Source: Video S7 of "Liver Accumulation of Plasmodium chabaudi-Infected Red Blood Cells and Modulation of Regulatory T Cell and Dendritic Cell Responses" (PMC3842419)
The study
The authors infect mice with the blood-stage malaria parasite Plasmodium chabaudi chabaudi AS and use intravital microscopy of the exposed liver lobe, with flow cytometry and culture assays, to study infected red blood cells, regulatory T cells and dendritic cells in the liver.

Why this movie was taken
It is an uninfected control, a reference for normal dendritic cell behaviour. It is an enlarged detail of one area of Video S6. The mouse is CD11c-YFP on a B10.PL background; dendritic cells carry YFP (shown green). Rhodamine B-Dextran, injected intravenously just before imaging, marks the blood vessels (red). No parasites were given. Single panel, anaesthetised mouse, spinning disk confocal, 20X objective, z-stacks of 7 to 10 planes 2 µm apart. The printed clock runs from 0.00 to 29.26 min over 39 frames, so about 46 s per frame. Axis numbers are 10 units apart, probably µm; the caption of Video S6 gives 20×20 µm squares, so the grid size in this detail is uncertain.

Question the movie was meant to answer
How do dendritic cells in an uninfected liver look and behave over time, in relation to the blood vessels?

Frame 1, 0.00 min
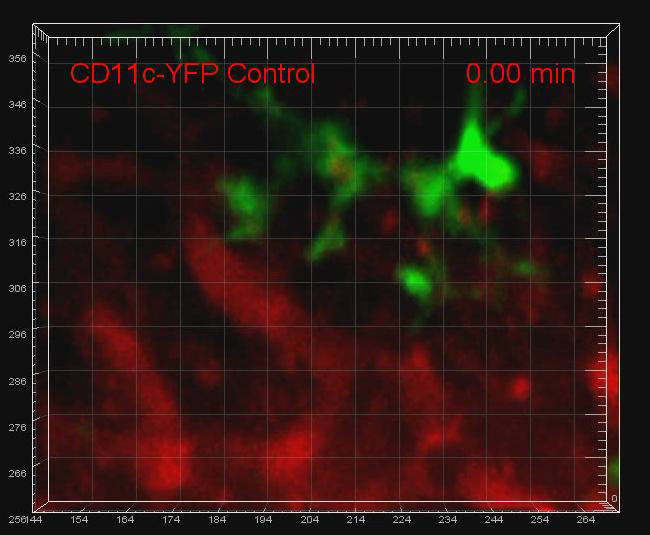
The liver's dendritic cells are sentinels: they sample material arriving in slow sinusoidal blood, and when they sense infection they mature and can prime or restrain T cells. Here CD11c-driven YFP marks them; in other work about 80% of YFP-positive liver cells in CD11c-YFP mice were CD11c+ dendritic cells (PMC9330531), so a few labelled cells may be of another type. Rhodamine B-Dextran fills the sinusoids, the wide, leaky capillaries that run between plates of hepatocytes; the hepatocytes are unlabelled and probably occupy much of the dark space. With no parasites given, the movie asks how far these cells move, reshape and contact vessels at rest, as a baseline for infected liver.

At the start, the dendritic cells form a loose group in a dextran-poor area beside the sinusoids, rather than being spread evenly along them. This may be tissue near a portal tract or the capsule, or simply where the vessels leave the shallow stack; the frame cannot settle which. Several are irregular or branched: the brightest has an angular body with a process reaching away from the vessels, and fainter cells nearly touch through extensions. Below them, a small compact body trails a thin process toward the vessel network, while faint strands link it upward to the brightest cell's neighbour and sideways to another of that cell's processes. It may therefore be a separate small cell or the swollen end of a process. Small dextran spots lie beside or over some cells, and could be captured tracer or vessel segments at another depth. One frame cannot show motility, but these shapes fit resident cells probing their surroundings.

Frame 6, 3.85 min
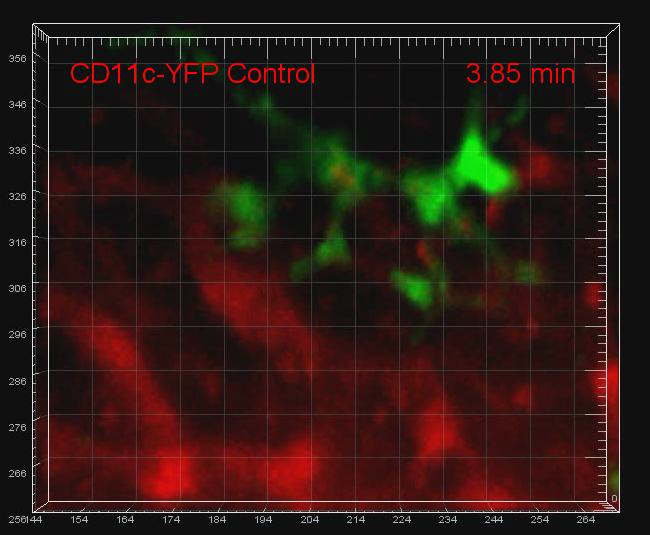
The dendritic cells hold their positions and reshape at their edges, as expected of resident cells sampling from a fixed site. Over nearly four minutes no cell body crosses the tissue or moves to a sinusoid. The brightest cell keeps its angular form and its close association with its dimmer neighbour. The small compact body lengthens on the side away from its thin trailing process, and the lower tip of the central branched cell widens and puts out a short, faint arm. Such local changes probably reflect actin-driven protrusion, letting a cell survey nearby surfaces without migrating.

The dextran spot over the central branched cell stays with it, which argues against tracer merely passing in blood but still fits either uptake or a fixed vessel segment. Sinusoids keep their general layout while dextran intensity shifts among segments; slight focal movement could explain this, and also some softening of cell outlines, so I would not infer altered blood flow.

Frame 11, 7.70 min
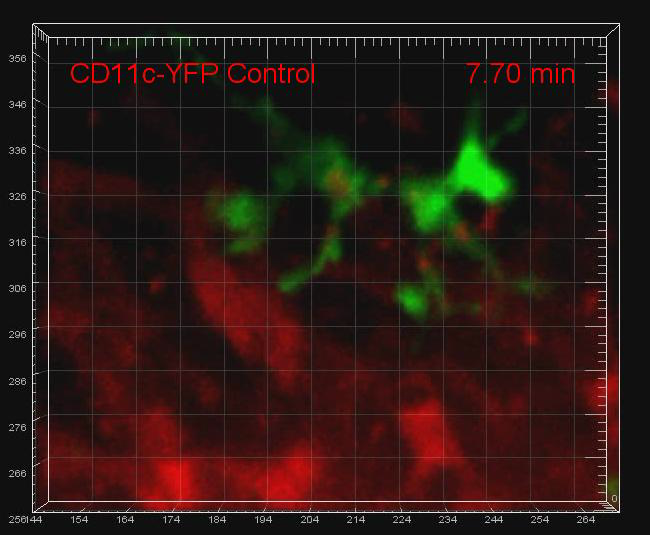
The dendritic cells keep probing from fixed sites while dextran signal is lost from part of a nearby sinusoid. The central branched cell draws its broad lower tip into a slender arm that reaches about 3 µm farther from its body toward the nearest sinusoid, mostly by 5.4 min, without contact being clear. This extension fits actin-driven surveying. The whole group also slides together by 2 to 3 µm the same way, so tissue movement adds to the arm's apparent advance. The small compact body shortens and rounds, reversing its earlier lengthening, while the brightest cell and its neighbour keep their relative places. The dextran spot on the branched cell persists, still compatible with uptake or a fixed vessel.

Farther from the cells, one sinusoid loses dextran signal from its far end toward the junction. Its filled length is nearly stable to 6.2 min, then drops by about 7 µm and, one time point later, by about 16 µm, leaving a short stub. The sinusoid beside the branched cell dims around 5.4 to 6.2 min and recovers. Red cells in rat sinusoids travel at roughly 0.4 mm per second (PMC1550823), so this retreat is far too slow to be flowing blood itself. Packed or stalled blood cells excluding dextran, or local narrowing, could cause it, but so could the sliding tissue tilting the vessel out of the shallow stack. No labelled dendritic cell is at the site, so nothing links them to it.

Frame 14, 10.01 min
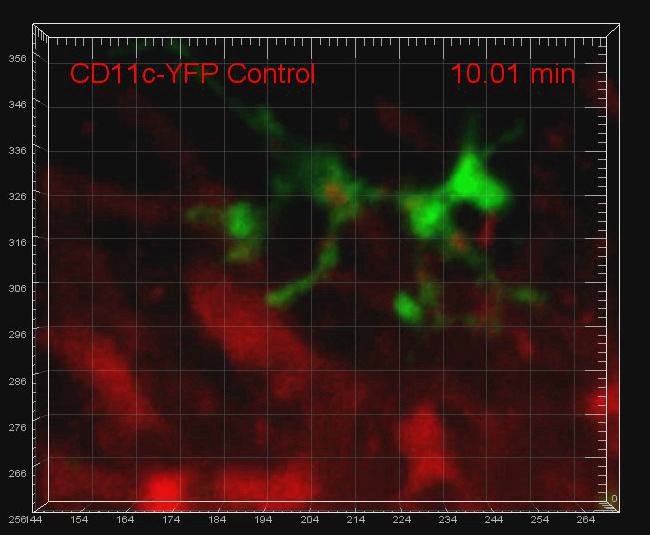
The partly emptied sinusoid regains dextran, so the vessel remains and either its contents or its depth in the stack is shifting. Signal returns first as a patch at the far end, briefly joined to the junction by a thin thread. The patch then stands alone, and by 10.01 min an elongated segment is filled while the stub near the junction has dimmed. Neighbouring sinusoids stay filled, which favours irregular plasma gaps between packed blood cells or intermittent perfusion. The tissue slides a further 2 µm or so over the same period, however, so local tilting remains possible, and at 46 s per frame successive fillings could mimic a moving front.

The dendritic cells keep surveying from fixed sites. The central branched cell's slender arm lengthens by 2 to 3 µm and its tip now nearly abuts the adjacent sinusoid, though the slide exaggerates its advance and contact remains unproven. The cell nearest the sinusoids extends a new process sideways, about 13 µm from its centre by 10.01 min, probably through actin-driven protrusion. Its body looks smaller, sharper and brighter, from condensing or from coming into better focus. The dextran spot on the branched cell persists.

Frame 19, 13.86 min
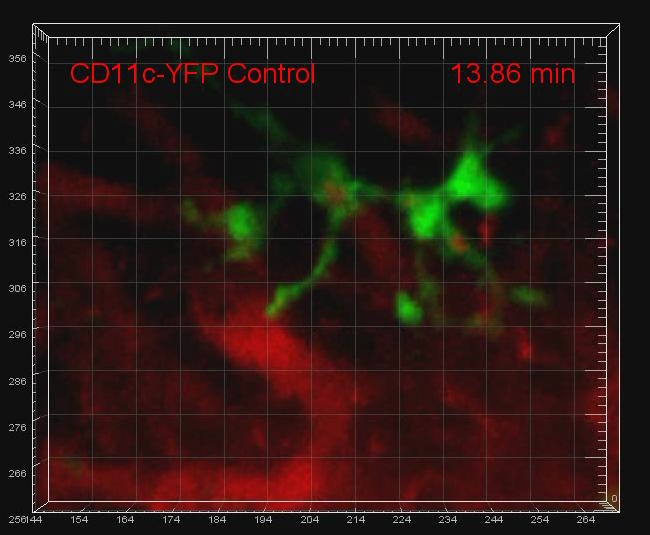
Several sinusoids change their dextran content at once, consistent with uneven perfusion through the network. The one farthest from the dendritic cells fades progressively from its far end, until little distinct signal remains. A second, short segment below the dendritic cells also disappears. The sinusoid beside the central branched cell shrinks to a patch, dims, then refills into a continuous curved channel by 13.86 min. A fainter segment between the branched cell and the brightest cell's neighbour has become distinct. Shifting plasma gaps between packed blood cells, or changing sinusoid calibre, could produce this. The dendritic cells' sideways slide has nearly stopped, which argues against it as the whole cause, but vessels vanishing in one place and emerging in another is also what a tilting stack would show.

The dendritic cells keep their sites throughout these changes. The central branched cell's arm bends at its tip toward the refilling sinusoid and now overlaps its edge, probably by local actin remodelling. Overlap in projected planes does not prove contact, and nothing shows that the cell responds to the vessel. Its dextran spot persists. The compact body has lost the last trace of its thin trailing process and is now a rounded knob.

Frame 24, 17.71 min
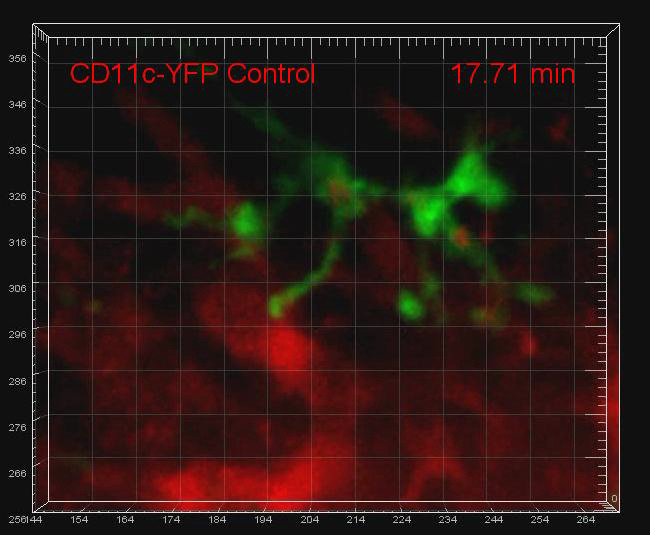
The branched dendritic cell has stopped extending and now holds its arm at the sinusoid's edge, while the plasma content beside it keeps changing. The arm stays about the same length and only its tip reshapes, switching between slanted and blunt. The adjacent sinusoid dims, brightens in a patch next to the tip, evens out, then brightens in nearly the same place by 17.71 min. Because the arm neither follows nor withdraws from these swings, its position does not seem to depend on local filling, although contact with the vessel wall remains unproven.

This repeated, reversible filling supports uneven perfusion, probably shifting plasma and blood cells. Elsewhere, one sinusoid near the compact body loses signal as its neighbour gains some, and a branching segment far below the cells appears; small depth shifts could contribute.

The cell nearest the sinusoids keeps its body in place but hooks, then stretches its side process into a thinner strand overlapping a vessel, consistent with continued local probing. The faint thread joining the compact body to the other process of the brightest cell's neighbour disappears, leaving two separate knobs that hang from that cell's processes. The compact body thus looks more like a swollen process end than a separate cell. The branched cell's dextran spot persists through the vessel fluctuations, which modestly favours retained tracer over a perfused segment.

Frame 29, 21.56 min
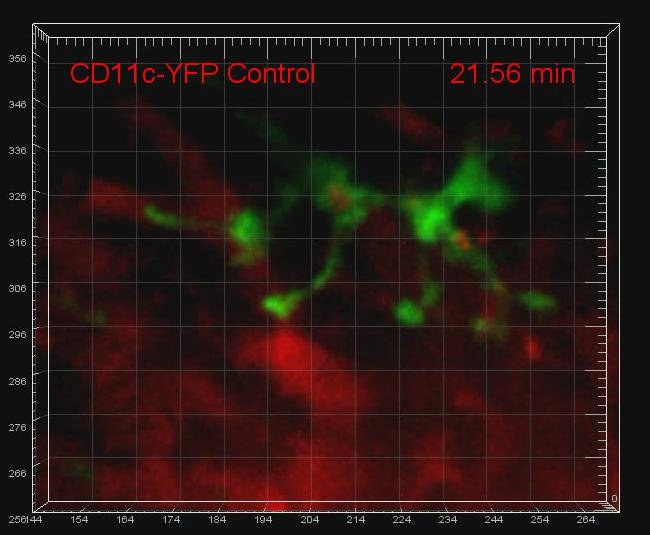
The branched dendritic cell reorganises the tip of its arm without moving its body. The blunt tip first slants, then forks by 20.02 min, and the sideways branch becomes dominant, so by 21.56 min the tip lies across the sinusoid's end rather than pointing into it. Splitting and turning like this probably reflects competing actin-driven protrusions, a way to sample a new surface from the same site. A narrow gap now separates the tip from the filled plasma, which weakens the earlier impression of contact.

The cell nearest the sinusoids draws its faint, irregular side process into a straighter strand with a brighter, slightly swollen tip, reaching about 5 µm farther beside a vessel that is regaining dextran. That coincidence does not show a response to the vessel. The brightest cell loses roughly a third of its displayed YFP signal while its adjoining neighbour holds steady, most simply because it is sinking out of the stack.

The large sinusoid far below the cells loses most of its bright plasma signal within about two minutes, shrinking to a patch first, while the segment beside the arm dims and refills. Uneven perfusion still fits, though deeper vessels may also be leaving the stack.

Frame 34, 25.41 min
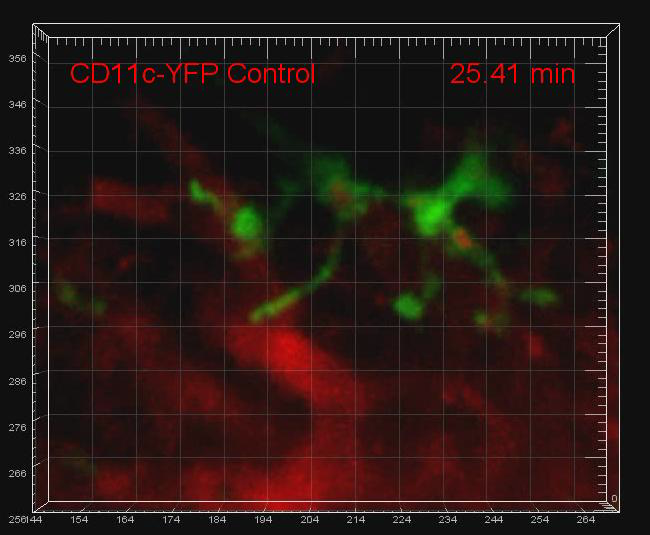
The dendritic cells rework their processes in opposite ways while their bodies stay put, which is scanning without migration. The cell nearest the sinusoids withdraws the side process it had just extended. The tip first hooks upward, then comes back by roughly ten axis units, and by 25.41 min it is a short, kinked arm that has swung off one vessel and overlaps the neighbouring one. Probably the process lost its anchorage and was pulled in as actin regrew in a new direction.

The branched cell resolves its forked tip within one frame: the sideways branch takes over and lengthens into a single slender rod. The rod then tilts toward and away from the sinusoid, ending along the plasma's dim margin. The gap I noted was therefore temporary, though wall contact remains unproven.

Plasma signal in the adjacent sinusoid shrinks to a patch by 23.87 min, then refills into a channel continuous with the deeper segment. Both arms persist through this, so filling still does not appear to drive them.

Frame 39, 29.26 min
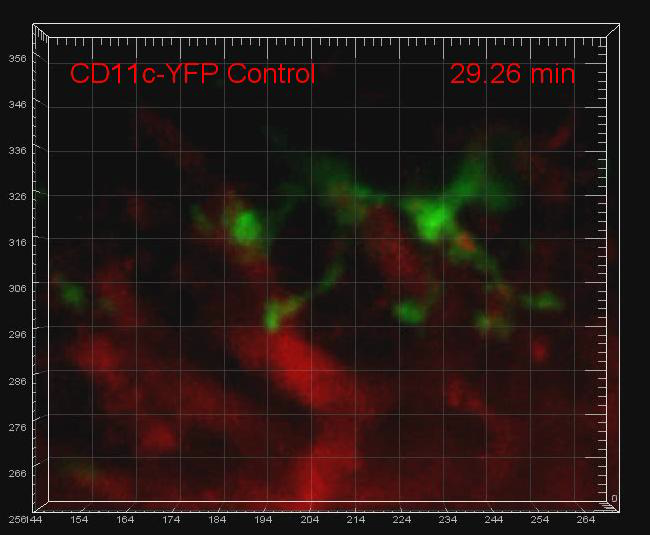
The dendritic cells end the recording still anchored, with only their processes moving. The cell nearest the sinusoids continues the withdrawal I noted: its kinked arm first thins and straightens, then is drawn almost back to the body by 27.72 min, leaving only a faint, short fringe by the end. The branched cell keeps its arm but swings the tip at nearly every time point: it hooks, turns sideways past the sinusoid's end, then shortens, thickens and bends down to abut the plasma. Probably local actin growth and retraction redirect the tip over a lasting shaft. The adjacent sinusoid stays filled throughout, so these turns do not need changes in filling.

The dextran-filled segment between the branched cell and the brightest cell's neighbour brightens, fades and brightens again, as it has before. The branched cell's own dextran spot dims, but so does the cell's YFP, so both may be sinking out of the stack and the dimming does not count against retained tracer. The spot on the neighbour's process stays bright and in place on that cell. The brightest cell loses about another quarter of its signal.

Over 29 minutes, no labelled body visibly migrates: the uninfected baseline here is sessile cells with restless processes.

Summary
Liver dendritic cells survey tissue and blood-borne material. Here CD11c-YFP-labelled cells do so from fixed sites, moving their processes rather than their bodies. At 0.00 min they form a loose, branched group beside dextran-filled sinusoids. By 7.70 min the central branched cell has drawn its broad lower tip into a slender arm, which overlaps a sinusoid's edge by 13.86 min. The arm then lasts to the end while its tip bends, forks (20.02 min) and turns, probably through local actin growth and retraction. The cell nearest the sinusoids starts a side process around 9 min, stretches it to about 22 µm from its centre by 21.56 min, and has withdrawn most of it by 27.72 min. The whole group slides by 6 to 7 µm, mostly between 4 and 11 min, and all parts of the wider field followed in Video S6 slide the same way, so this is tissue movement; it accounts for part of the arm's apparent advance. Dextran leaves and refills several sinusoids from about 5 min onward. Uneven perfusion is possible, but these losses began as the tissue slid, and in another uninfected liver of the study that hardly moved (Video S4) nearly all sinusoids stayed filled, so depth shifts probably contribute.

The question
The movie answers this partly. In this uninfected liver, the followed dendritic cells are irregular or branched and sessile, extending and retracting processes over minutes; 0.00, 7.70, 13.86, 21.56 and 29.26 min show this well. Most bodies lie beside sinusoids rather than inside their plasma, and two processes reach or overlap vessel edges (13.86 and 21.56 min). Wall contact, antigen sampling and any response to blood flow are not shown: the stack is shallow, endothelium is unlabelled, and process movements did not consistently follow vessel filling. This is one small group in one mouse, without an infected comparison here. One axis unit is one micrometre, by the matching axes and 20 µm squares of Video S6.

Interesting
1. Dendritic cells may form a connected network. Faint YFP nearly spans the gap between the branched cell and the brightest cell's neighbour from the start, and looks continuous from about 11 min. The small compact body also seems to be a swollen end of that neighbour's process. These links could allow material exchange, or be mere overlap; low confidence, as a grid line runs along the bridge. Mosaic two-colour labelling and super-resolution imaging would separate the cells.

2. The brightest cell, at the display ceiling until about 10 min, loses more than half of its displayed YFP signal by 29.26 min while its adjoining neighbour stays bright. Uniform bleaching alone fits poorly, and in the wider field only some cells fade; sinking out of the stack is likeliest, and reshaping or reporter loss is possible. I am confident of the dimming, not the cause. Deeper stacks with a second, stable cell label would test it.

3. A small YFP-positive object, two blobs joined by a strand, becomes detectable among the distant sinusoids around 14 to 15 min and brightens until the last minutes. It gains signal without changing site, so a cell or process entering the stack is likelier than an arriving cell, which would qualify "all sessile"; low confidence. Longer, deeper, faster imaging with an endothelial label would show its route.

